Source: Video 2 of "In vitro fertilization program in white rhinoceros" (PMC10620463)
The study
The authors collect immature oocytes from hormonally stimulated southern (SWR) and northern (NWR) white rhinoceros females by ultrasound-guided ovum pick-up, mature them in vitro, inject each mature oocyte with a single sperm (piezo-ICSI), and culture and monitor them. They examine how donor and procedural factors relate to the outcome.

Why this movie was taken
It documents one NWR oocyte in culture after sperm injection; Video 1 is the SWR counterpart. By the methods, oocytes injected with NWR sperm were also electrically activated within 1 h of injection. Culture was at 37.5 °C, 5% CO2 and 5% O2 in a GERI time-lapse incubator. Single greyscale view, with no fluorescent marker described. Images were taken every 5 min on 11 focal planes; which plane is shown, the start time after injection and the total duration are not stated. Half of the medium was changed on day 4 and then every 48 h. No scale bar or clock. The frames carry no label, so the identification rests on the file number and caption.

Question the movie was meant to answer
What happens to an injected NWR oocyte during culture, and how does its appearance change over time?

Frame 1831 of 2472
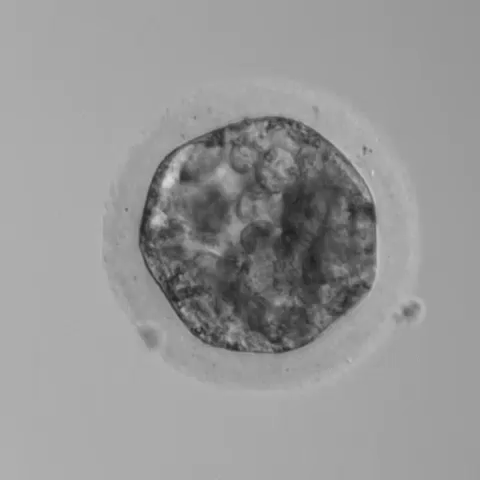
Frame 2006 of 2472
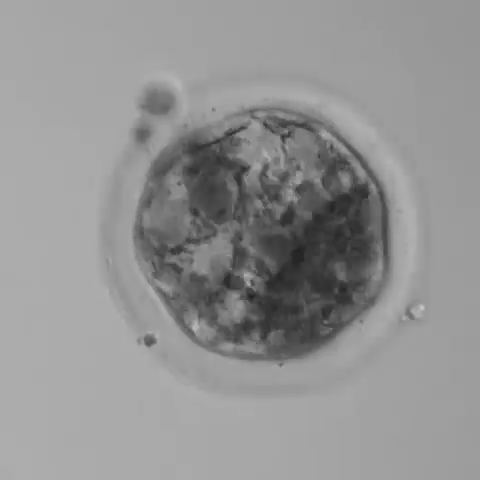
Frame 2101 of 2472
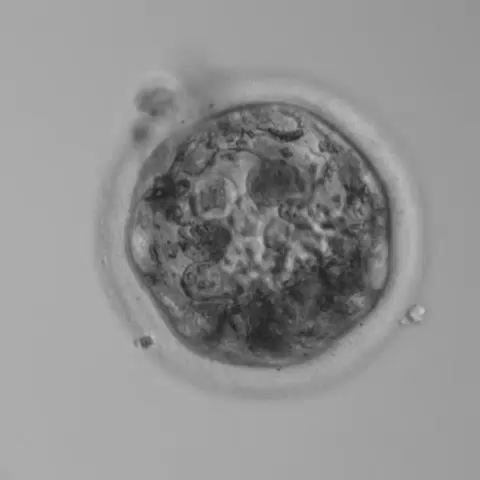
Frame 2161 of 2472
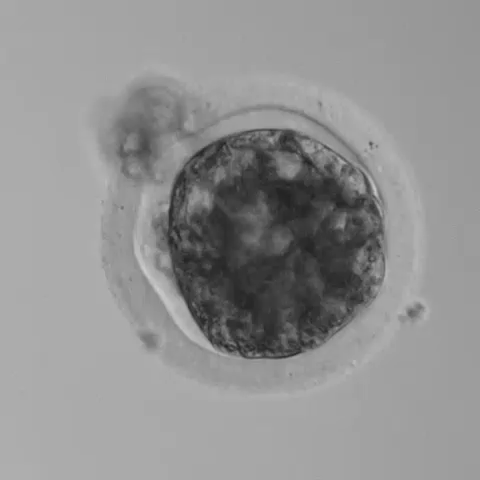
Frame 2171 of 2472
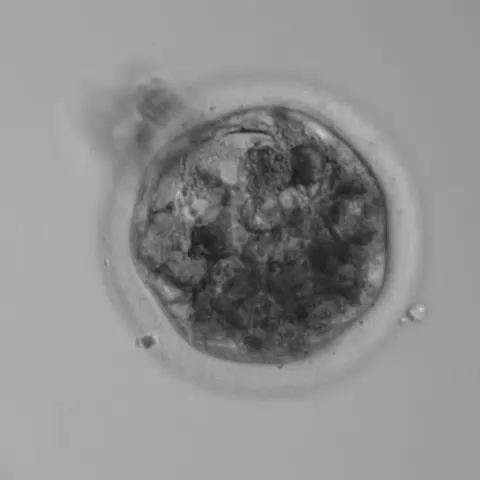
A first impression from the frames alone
The excluded bodies may be what leaves through the zona: they vanish inside just before material appears outside. Seen: several pale rounded bodies line the left and lower perivitelline space at 1624-1765. The expanding embryo fills that space by 1831, and by the notes the first body appears outside the zona at 1841. When collapse and contraction reopen gaps at 2161 and 2276, only a few small bodies remain on the left, and the lower gap where the largest vesicles lay looks empty. Inference: the first expansion may have squeezed the excluded bodies out through a breach such as the piezo hole. This differs from trophectoderm herniation and would make the embryo's waste the early outgrowth. Flattening, lysis, reuptake or movement out of plane are alternatives.

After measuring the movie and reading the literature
Embryo debris hides before a blob leaves
In one rhinoceros blastocyst the largest discarded vesicles flatten and disappear from view shortly before a blob appears at the shell, but nothing was seen crossing, and in the only other embryo filmed discarded material stayed squashed inside while a blob came out elsewhere.

The test that would settle this, following each discarded vesicle through all focal planes or identifying the outer cells, cannot be run on this single-plane movie. No vesicle (0) was seen crossing the shell, in one embryo.

What is seen is the order. Pale vesicles occupy the lower gap until 1766; the expanding embryo squashes them, leaving flattened remnants at 1806-1821. The displayed plane changes at 1826, but zona specks show that 1876 and 1896-1901 return to the earlier plane, and no rounded vesicle is in the reopened lower gap. The statement does not hold for every body: one on the left remains, nearer the exit.

A two-lobed body is absent at 1836 and present at 1841 in one plane, when embryo area peaks. At 1841 it still lies mainly over the zona ring; it is clearly outside by 1896. The reader's date is therefore for entry to the zona in projection, not certain exit. A second body follows at the same site by 1981-2001.

The comparison went against the proposed link. In Video 1 (1 of 1) rounded vesicles are also hidden by expansion, but granular material stays between embryo and zona on the right at 2053-2341. Meanwhile a body emerges from a notch elsewhere at 2317, is absent at 2329-2353 and returns by 2357-2365. This may be retraction or a focus change. It shows hiding with retention, and an outflow while such material is still inside. A whole-circumference outside test did not separate positives from background, so absence of earlier outflow there rests on sampled images.

My account is that expansion hides the waste and, separately, pushes probable embryo material through a small breach (about 0.6 for the first body). Ejected waste keeps about 0.2: the lower vesicles really are missing from the displayed plane, the body is pale and vesicle-sized, and the interval is only 20 frames. Injection hole, trophectoderm identity and a shared mechanism are inference; I claim nothing beyond these two embryos.

The passages I read of the source paper do not discuss this; Figure 2E shows unremarked bodies outside an uncleaved oocyte. The nearest paper opened reports excluded fragments hidden but retained in expanded bovine blastocysts; mouse work reports material at zona breaches. Exit of excluded debris would be new, and it is not shown. Zona thickness in the two movies also runs opposite to the paper's subspecies statement, so labels deserve checking.

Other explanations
A. Excluded bodies squeezed out (the reader's reading). For: order, 20-frame gap, pale look and size, size peak, same-plane emptiness of the lower gap. Against: 0 crossings seen; a nearer left-hand body stays; Video 1 retains its material. About 0.2.
B. Flattening or displacement out of plane with retention. For: flattening seen in place; retention seen in Video 1 and reported in cattle. Against: the lower gap is clear of vesicles in the same plane at 1876 and 1896. Explains the disappearance, not the outer body; compatible with the best account.
C. Reuptake or lysis. For: pale ovoid at the embryo edge at 1881-1886. Against: could be a blastomere or cavity; no marker. Untested.
D. Focus artefact. For: plane switch at 1826. Against: both events hold within one plane. Rejected as the whole explanation.
E. Debris from the dish. Against: repeated additions at one site and lines across the zona. Unlikely.

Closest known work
Nearest: PMC7813684 (opened, passages). Over 42% of expanded bovine blastocysts hold fragments in the perivitelline space that are hard to see before mechanical hatching. Same: expansion hides excluded cells. Differs: they are retained. What would be new is exit of such bodies through a breach, which is not shown here; what is left is a time-lapse example in rhinoceros.
PMC10310642, PMC8356461 (opened, passages): human blastocysts leave excluded debris in the zona after hatching; again retained.
PMC5911372 (opened, passages): in mouse, cytoplasm leaks through a zona breach in hypotonic shock, and a small cell mass starts out through a 5 um piezo breach then stops. Nearest for the outflow; cells and cytoplasm, not waste.
PMC5383253 (opened, passages): 8-shaped mouse hatching, with collapse and re-expansion of the outside part; cites small ICSI holes.
PMC8564066 (opened, passages): piezo-hole assisted hatching in mouse.
PMC6031672 (opened, passages): earlier rhino ICSI embryos; a hybrid hatched; no such exit in the passages.

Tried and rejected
My first version said Video 1 loses its vesicles; closer views show granular material retained on the right, so that claim is withdrawn. Whole-circumference outside test on Video 1: background reaches 4.7 at 1933, against 6.7 at 2317 but only 3.0, 4.2, 3.9 and 2.9 at other positive frames, so it cannot establish absence. Absence of an outer body before 2313 therefore rests on images sampled from 1861-2309 in one displayed plane each. Earlier outside boxes were contaminated by the embryo or missed the 2317 body. The particle plane proxy of a check had a misplaced box; only the speck proxy of a check is used, up to 1911. Late outer-mass areas are rough, vary with plane, and do not prove growth. Body tracking failed through flattening.

